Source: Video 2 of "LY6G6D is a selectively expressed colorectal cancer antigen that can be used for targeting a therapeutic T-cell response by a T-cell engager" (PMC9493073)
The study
The authors made a bispecific T-cell engager (TcE) that binds LY6G6D, a surface protein on some colorectal cancer cells, and CD3 on T cells. They test what it does to human cells with and without LY6G6D, grown alone or together.

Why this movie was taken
It is part of the 3D spheroid experiments using pathway blockers. Spheroids formed for three days before human PBMCs (5 per tumor cell) and treatments were added; imaging was on an IncuCyte. Top row: NCM460D (target negative, GFP, green) cocultured 1:1 with LS1034 (target positive, unlabeled). Bottom row: LS1034 alone (target positive, GFP, green). Green therefore marks a different cell line in each row. Columns: control (composition not specified); 10 nM TcE; 10 nM TcE plus triple blockade of Fas/FasL, TNFα and IFNγ signaling. Printed clock: 0 d 0 h to 6 d 12 h. Scale bars are printed in each panel.

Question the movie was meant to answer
How do the green cells in each culture change over time with the TcE, and does blocking the three pathways make any difference?

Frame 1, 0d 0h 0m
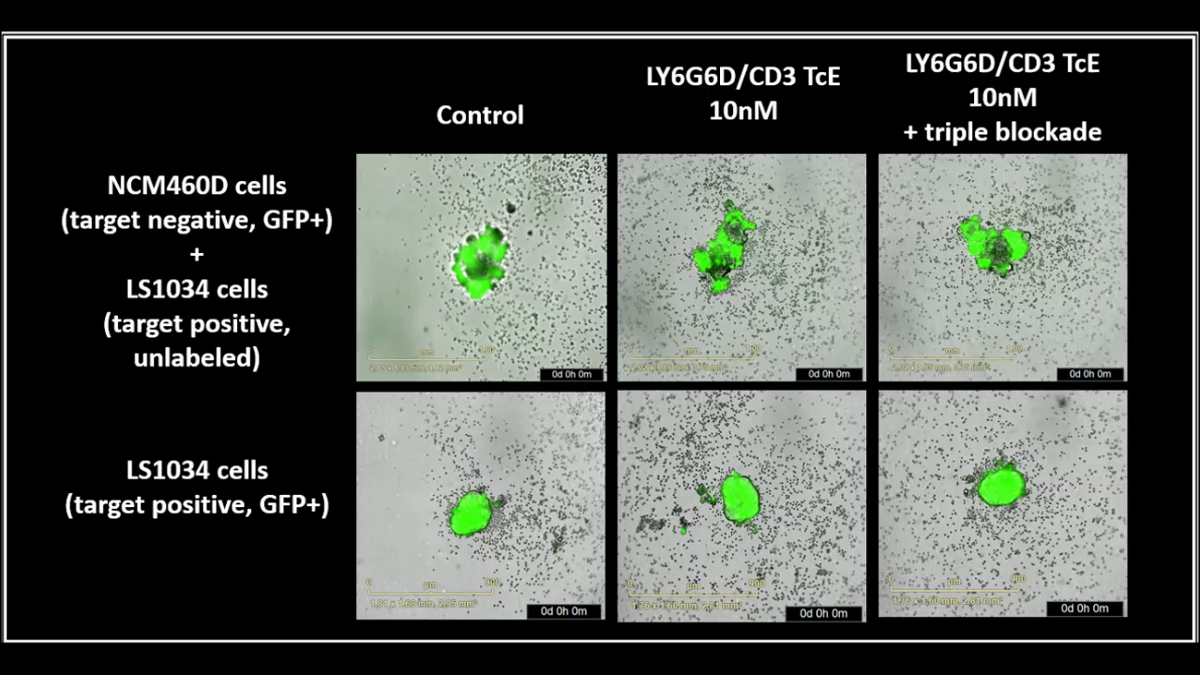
Each well holds a three-day-old tumor spheroid that has just received human PBMCs, whose T cells are the potential killers. The TcE should tether CD3 on a T cell to LY6G6D on an LS1034 cell, forcing an activating synapse whatever the T cell's own receptor recognises. In other T-cell engager systems, that contact delivers perforin and granzymes to the bound target, while the activated T cells also display FasL and release IFNγ and TNFα, which can sensitise or injure neighbours lacking the antigen (PMC5570333, PMC11967296). The GFP-labelled NCM460D cells in the mixed spheroids test for this bystander effect, and the triple blockade asks whether those three pathways carry it. The GFP-labelled LS1034 cultures report direct targeting instead. GFP marks cells still intact enough to hold the protein, so it tracks both growth and death.

At time zero no response is visible. The PBMCs lie scattered, almost all as small single cells; the few clumps beside the TcE-treated LS1034 spheroid, some with GFP, are probably shed tumor fragments with cells stuck to them rather than activated T cells. LS1034 alone forms compact, smooth-edged, uniformly GFP-bright spheroids, suggesting strong cohesion. The mixed spheroids are irregular, with GFP-positive NCM460D lobes around dark regions that are probably unlabelled LS1034, so the two lines seem partly sorted but remain in close contact. All three columns start with substantial GFP-positive masses.

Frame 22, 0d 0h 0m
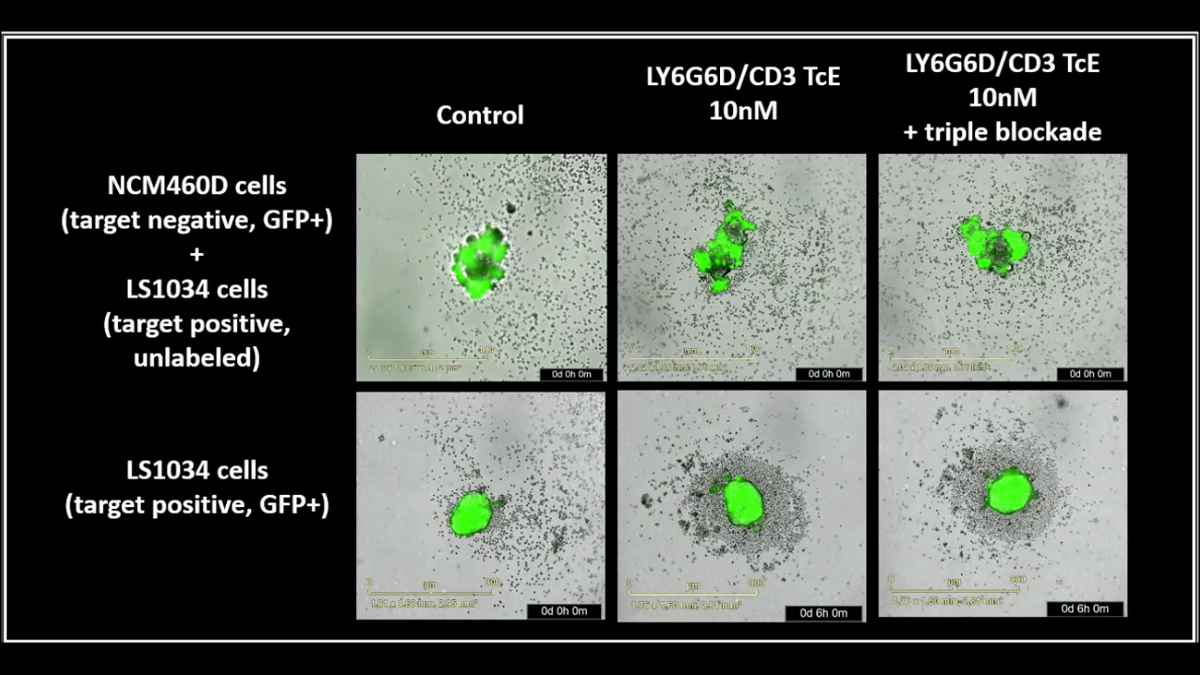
In both TcE-treated LS1034 wells, the PBMCs have massed around the spheroid by 6 h, turning from scattered single cells into a dense collar with only sparse cells and a few clumps left farther out. T cells are therefore now within reach of LY6G6D-bearing targets. Part of this is probably passive: if these are the round-bottomed wells usual for spheroids, cells settle toward the lowest point, and loose GFP-positive LS1034 fragments now lie within or beside the collar too. TcE tethering and T-cell crawling may add to it, but the control and mixed wells still read 0 h, so the gathering cannot yet be credited to the TcE.

The LS1034 spheroids remain compact and GFP-bright, with no clear loss of mass. T cells must still penetrate a cohesive tumor and build up killing capacity, so this looks like the contact phase before visible damage. The collar forms with triple blockade too, so gathering does not appear to need Fas/FasL, TNFα or IFNγ signaling.

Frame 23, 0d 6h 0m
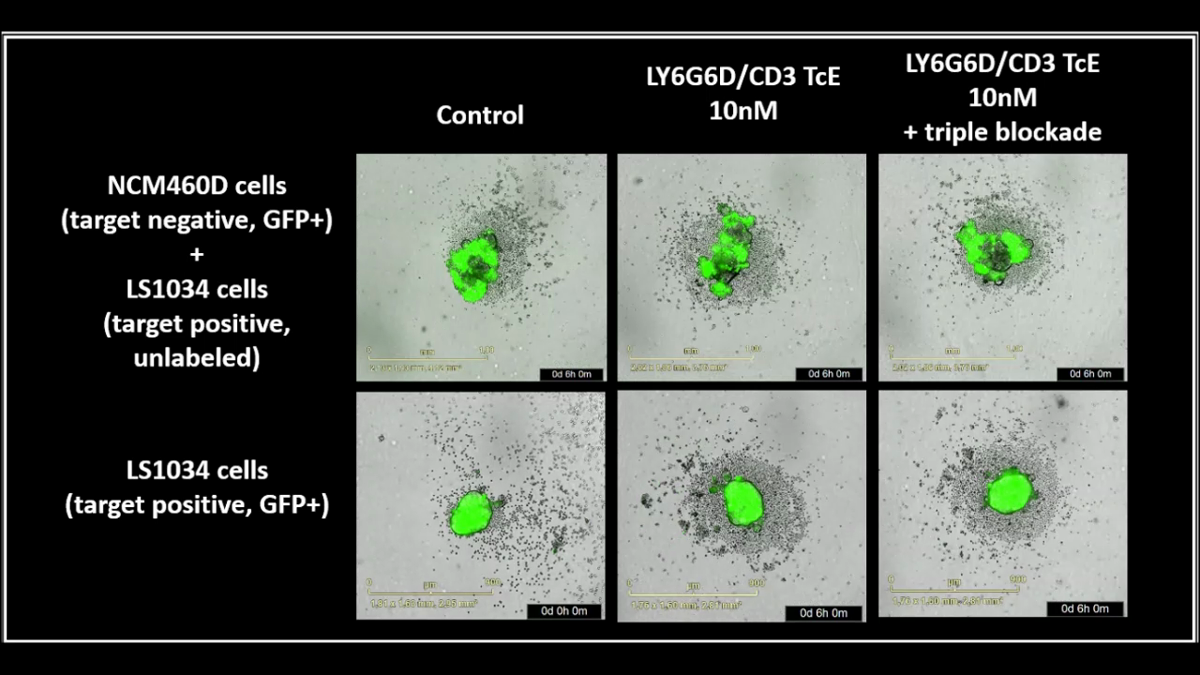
PBMCs have now gathered around all three mixed spheroids by 6 h, including the control, where scattered single cells have become a dense collar, heavier on one side. If the control lacks a functional TcE (its composition is not stated), this settles the question left open earlier: gathering needs neither the engager nor the three blocked pathways, and is probably mostly cells settling toward the well's low point. The collar therefore shows that T cells can reach the tumor, not that synapses have formed. The LS1034 control still reads 0 h, so it cannot yet be compared.

The NCM460D lobes stay GFP-bright in every column, around the same dark, probably LS1034-rich regions, with only slight shape changes and no loss that tracks treatment. No bystander injury is visible yet. That would fit a delay while T cells engage LS1034, become activated and build up FasL and cytokines, but unlabelled LS1034 death could go unseen here.

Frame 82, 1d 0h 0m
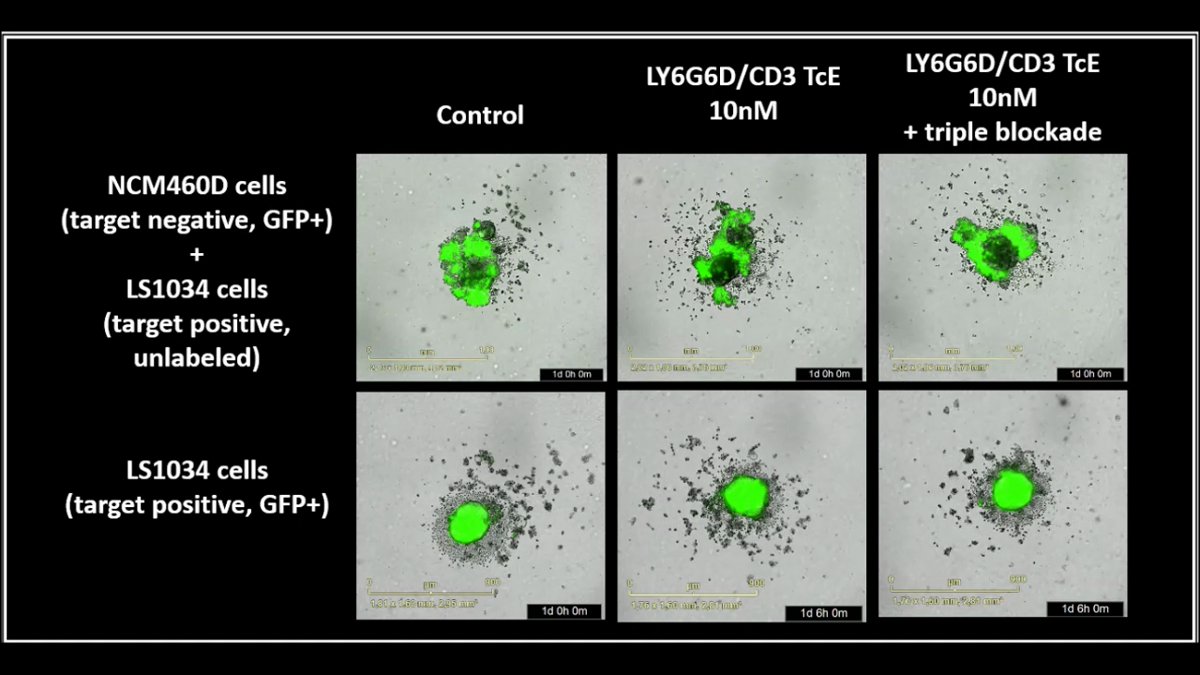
PBMCs are now aggregating and packing against the tumors: over the first day the fine, single-cell collar shrinks inward and its outskirts break into coarse clumps. The LS1034 control also gained a collar by 6 h and clumps by 1 d, so neither gathering nor clumping by itself demonstrates TcE action, and clusters alone are not a safe sign of T-cell activation here.

The first difference that may track the engager lies within the mixed spheroids. With TcE, with or without blockade, the GFP-negative regions have become darker, denser and more rounded, more so than in the control. T cells may be accumulating on LY6G6D-bearing LS1034, or those cells may be compacting or starting to die; transmitted light cannot separate these.

LS1034 grown alone stays cohesive and GFP-bright even at 1 d 6 h in the TcE wells, so wholesale direct killing is not yet visible. NCM460D lobes also persist in every column, giving no clear sign of bystander loss.

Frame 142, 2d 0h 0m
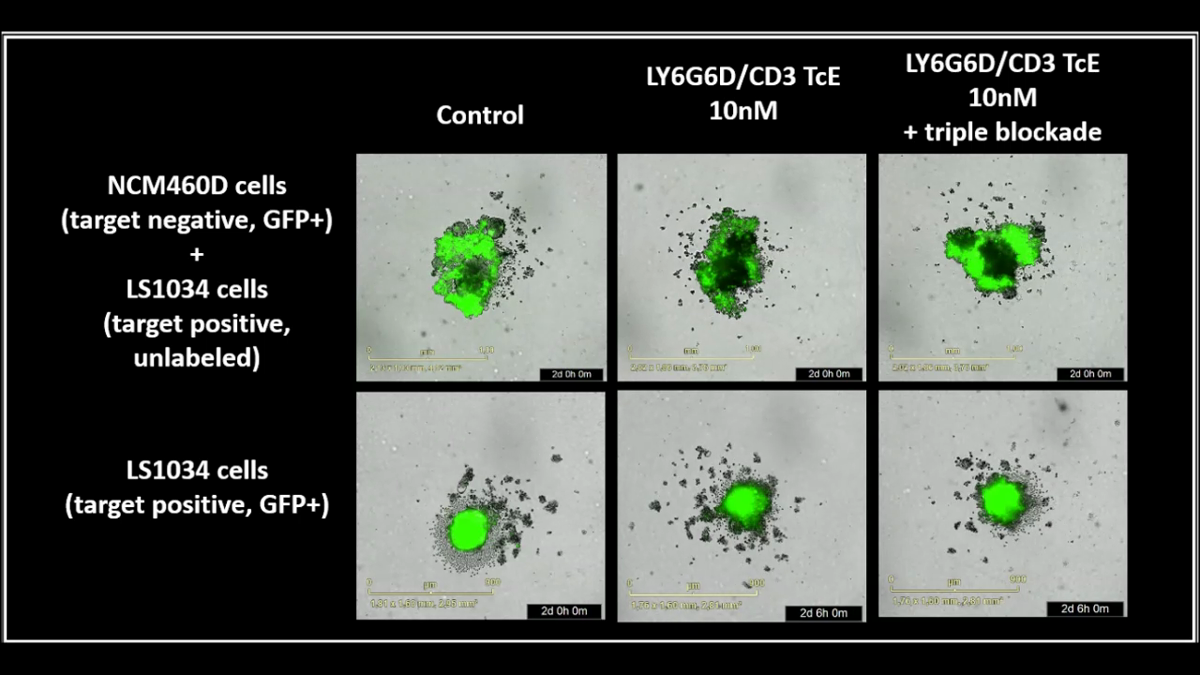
Target cell killing now seems to be under way, and a first bystander effect is separating the columns. With TcE, LS1034 spheroids lose their smooth outline: from about 1 d 12 h the rim dims and frays where PBMCs press against it, while the core stays GFP-bright. The blockade well follows, fraying clearly by 2 d 6 h, perhaps somewhat later. The control at 2 d stays sharp-edged. Erosion from the outside in fits T cells killing the LY6G6D-positive cells they touch first, probably with perforin and granzymes, since it proceeds without the three blocked pathways.

In the mixed spheroids, control NCM460D lobes spread and stay bright, so PBMCs alone do not stop their growth. With TcE, these antigen-negative cells become dim and patchy as dark material spreads through them, whereas with blockade they remain broad and bright around a dark centre. Fas/FasL, TNFα or IFNγ probably contribute to this loss, although overlying immune cells could also mask some GFP.

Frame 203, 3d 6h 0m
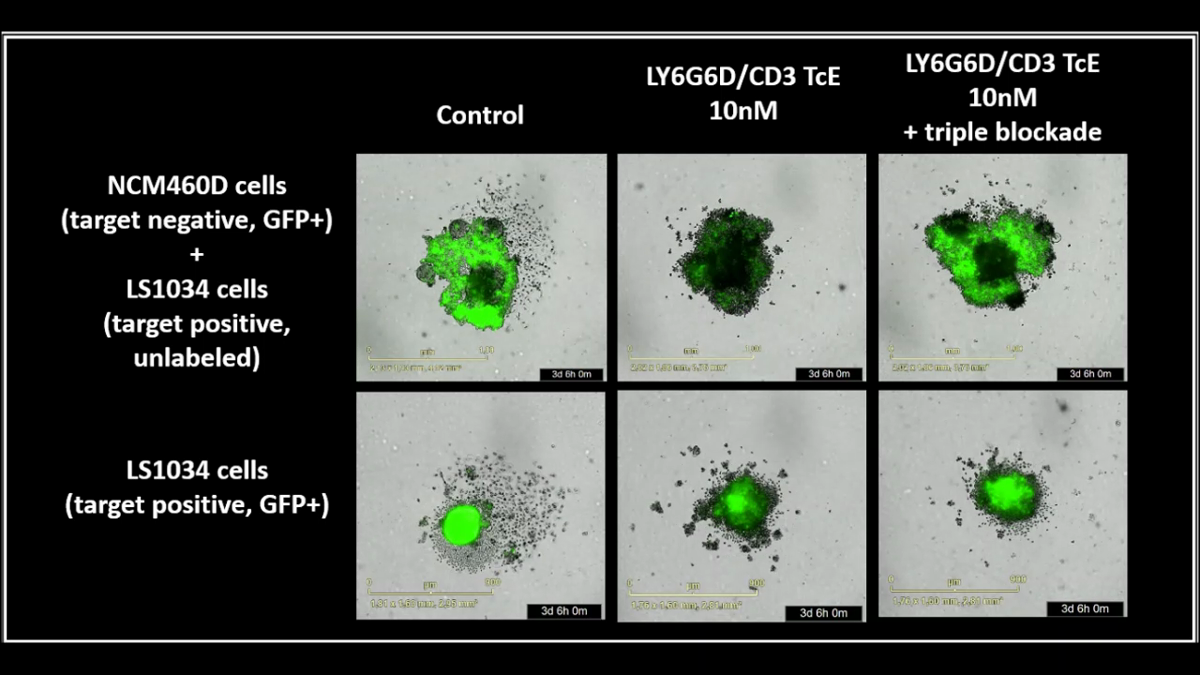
The bystander NCM460D cells are being lost with the TcE, although they lack LY6G6D. Their GFP fades steadily, to roughly 30% of its first-day peak by 3 d 6 h: dim, patchy lobes still ring the centre, while the mass becomes large, dark and granular, probably dead cells mixed with immune cells. With blockade, the lobes spread and stay largely GFP-positive around a more compact dark centre, though they turn grainier. This strengthens the case for Fas/FasL, TNFα or IFNγ, without saying which; some masking or reduced GFP production remains possible.

Direct killing of LS1034 is slower and moves inward: with TcE the bright core shrinks by about 40% in area between 2 d and 3 d 6 h within a frayed rim. The blockade spheroid frays too, with GFP spreading into a dim, ragged border, but its bright core stays about the same size, so these pathways may speed direct killing without being needed to start it.

In both controls the tumor cells persist, and PBMC clumps loosen into scattered cells. With TcE, many stay packed against the tumor, which fits engager-driven retention.

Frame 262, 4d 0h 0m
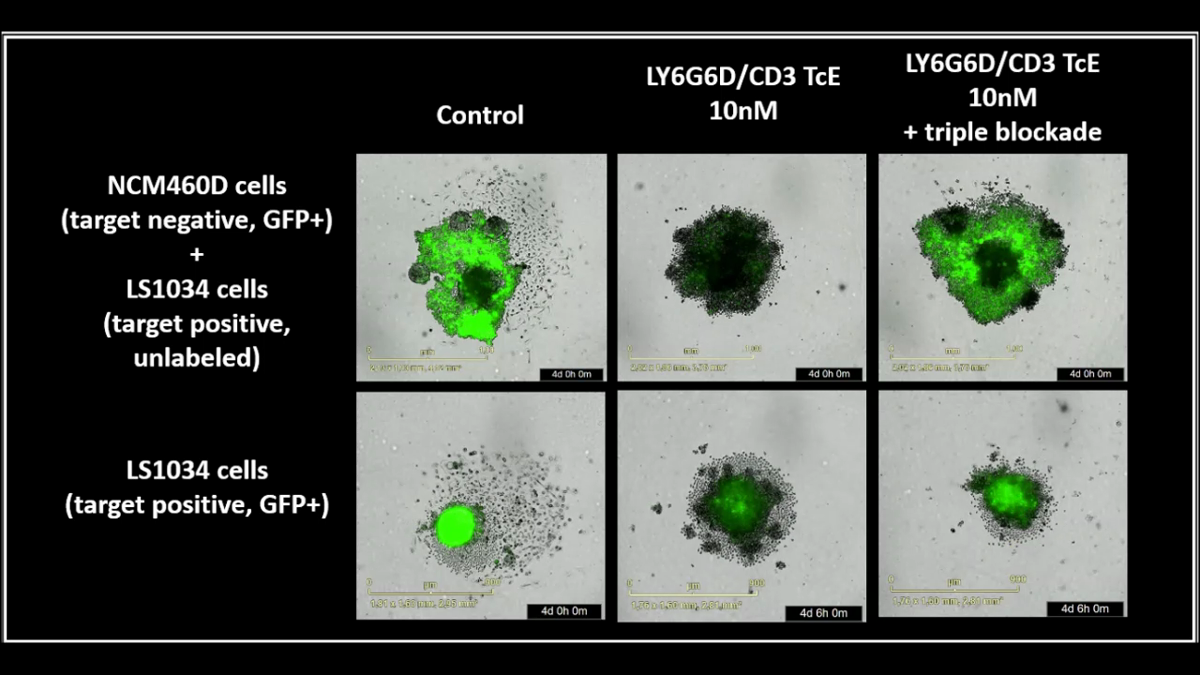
The T cells are probably now multiplying as well as killing. Around TcE-treated LS1034, a broad carpet of single cells spreads outward between 3 d 12 h and 4 d 6 h, enlarging the whole footprint from about 0.4 to 0.6 mm², and the mixed TcE spheroid gains a similar but thinner fringe. Timing fits proliferation after CD3 engagement, though loosening clumps or shed dead cells could contribute. In the controls, PBMCs beyond the collar scatter instead, and some become elongated, probably monocytes attaching and spreading.

The LS1034 core now dims throughout rather than mainly eroding from its edge, suggesting that damage has reached the interior, although overlying cells may mask some GFP. With blockade, the core shrinks modestly but stays brighter, and only a thin crescent of single cells lies beside it; the blocked pathways may therefore support direct killing or T-cell expansion.

NCM460D GFP now falls below a tenth of its peak with the TcE. With blockade, these bystanders persist and their lobes fill out into a broader mass whose outer zone is dimmer and grainier. This need not mean injury: in the companion movie, NCM460D alone without visible PBMCs also becomes dimmer and grainier as it spreads, so thinner layers are a simple explanation, with overlying immune cells or partial damage still possible. Both controls remain bright.

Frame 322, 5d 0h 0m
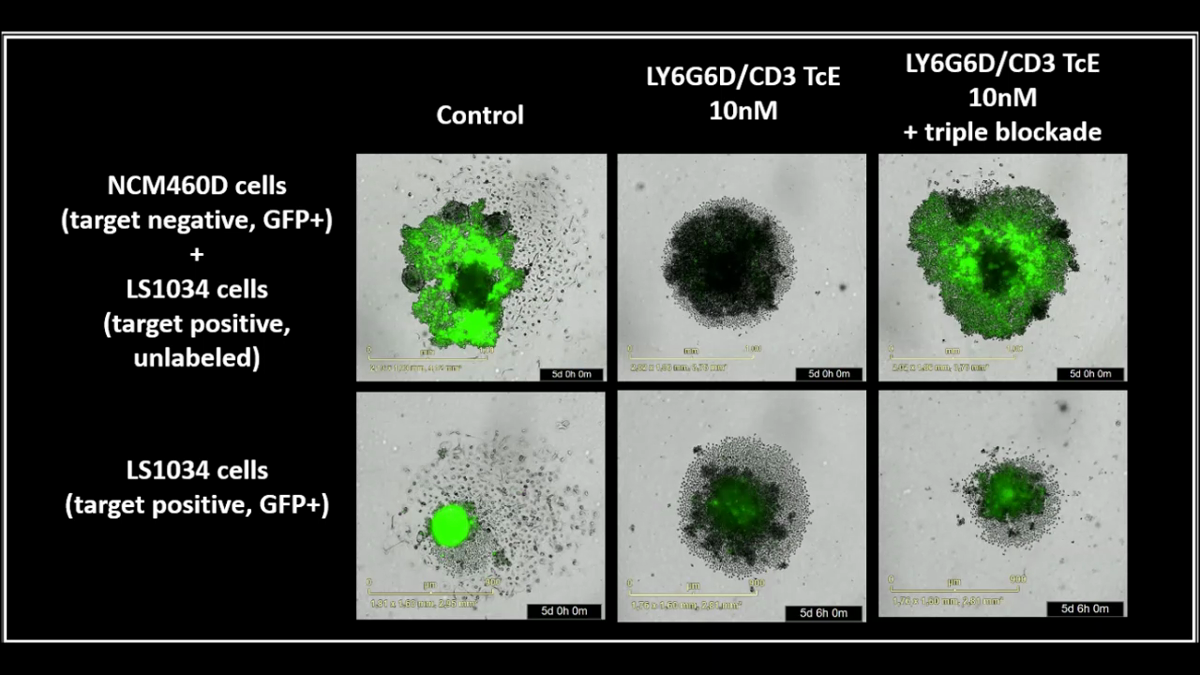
T cells are probably expanding with blockade too, but later and less. The thin crescent of single cells beside the blocked LS1034 spheroid widens from about 4 d 12 h into a modest carpet by 5 d 6 h. Its GFP core also shrinks and dims to about half its earlier signal, turning patchy, so direct killing continues without the three pathways, probably through perforin and granzymes. Without blockade, the core passed the same level about a day sooner, at 4 d 6 h, and is dimmer still, while the carpet grows further, to a footprint of about 0.8 mm² against 0.5 mm² with blockade.

In the mixed TcE culture, a similar halo rounds off the dark mass while NCM460D GFP falls to traces, leaving few detectable bystanders. Blocked NCM460D cells still form a broadening mass, brightest next to the dark centre, with a grainy, dimmer outer zone. Control NCM460D lobes also grow dimmer and grainier at their edges, so this need not be TcE injury; spreading into thinner layers or mixing with immune cells could contribute. Control LS1034 stays compact and bright.

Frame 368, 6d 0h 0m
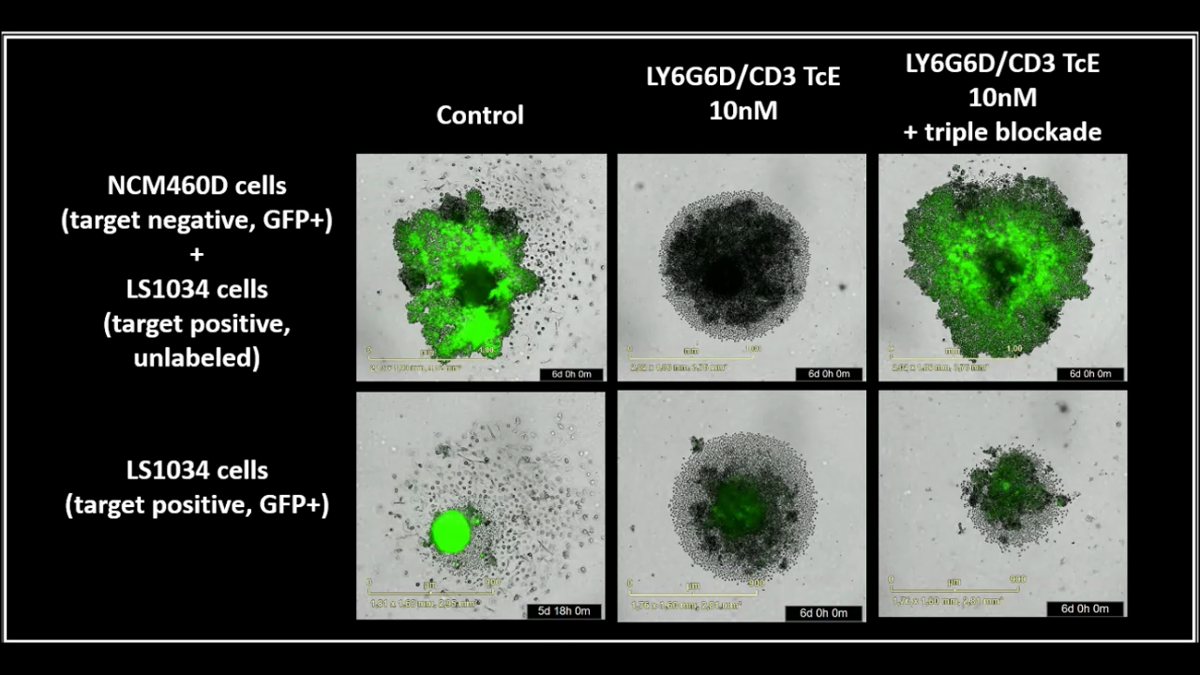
The late interval separates the two kinds of killing. With blockade, LS1034 targets keep losing GFP: the already dimmed core of 5 d 6 h breaks into faint patches by 6 d, now no brighter than with TcE alone. Direct killing therefore seems mainly slowed by the blockade, not prevented, and perforin and granzymes probably sustain it. The blocked spheroid and its immune-cell carpet cover only about half the area seen without blockade, so fewer expanded T cells could explain the delay.

The NCM460D bystanders do the opposite under the same blockade: their GFP-positive mass keeps widening in all directions, which fits survival with continued growth, although spreading and admixed immune cells may add area and explain the dimmer outer zone. With TcE alone, their GFP is essentially gone, yet the dark mass and its immune-cell halo keep enlarging, by nearly a third between 5 d and 6 d. The carpet around LS1034 also widens, somewhat more slowly than before. T cells in both cultures therefore probably go on expanding or dispersing after most of the GFP has gone.

Control LS1034 remains compact and bright at 5 d 18 h, and control NCM460D lobes continue to spread.

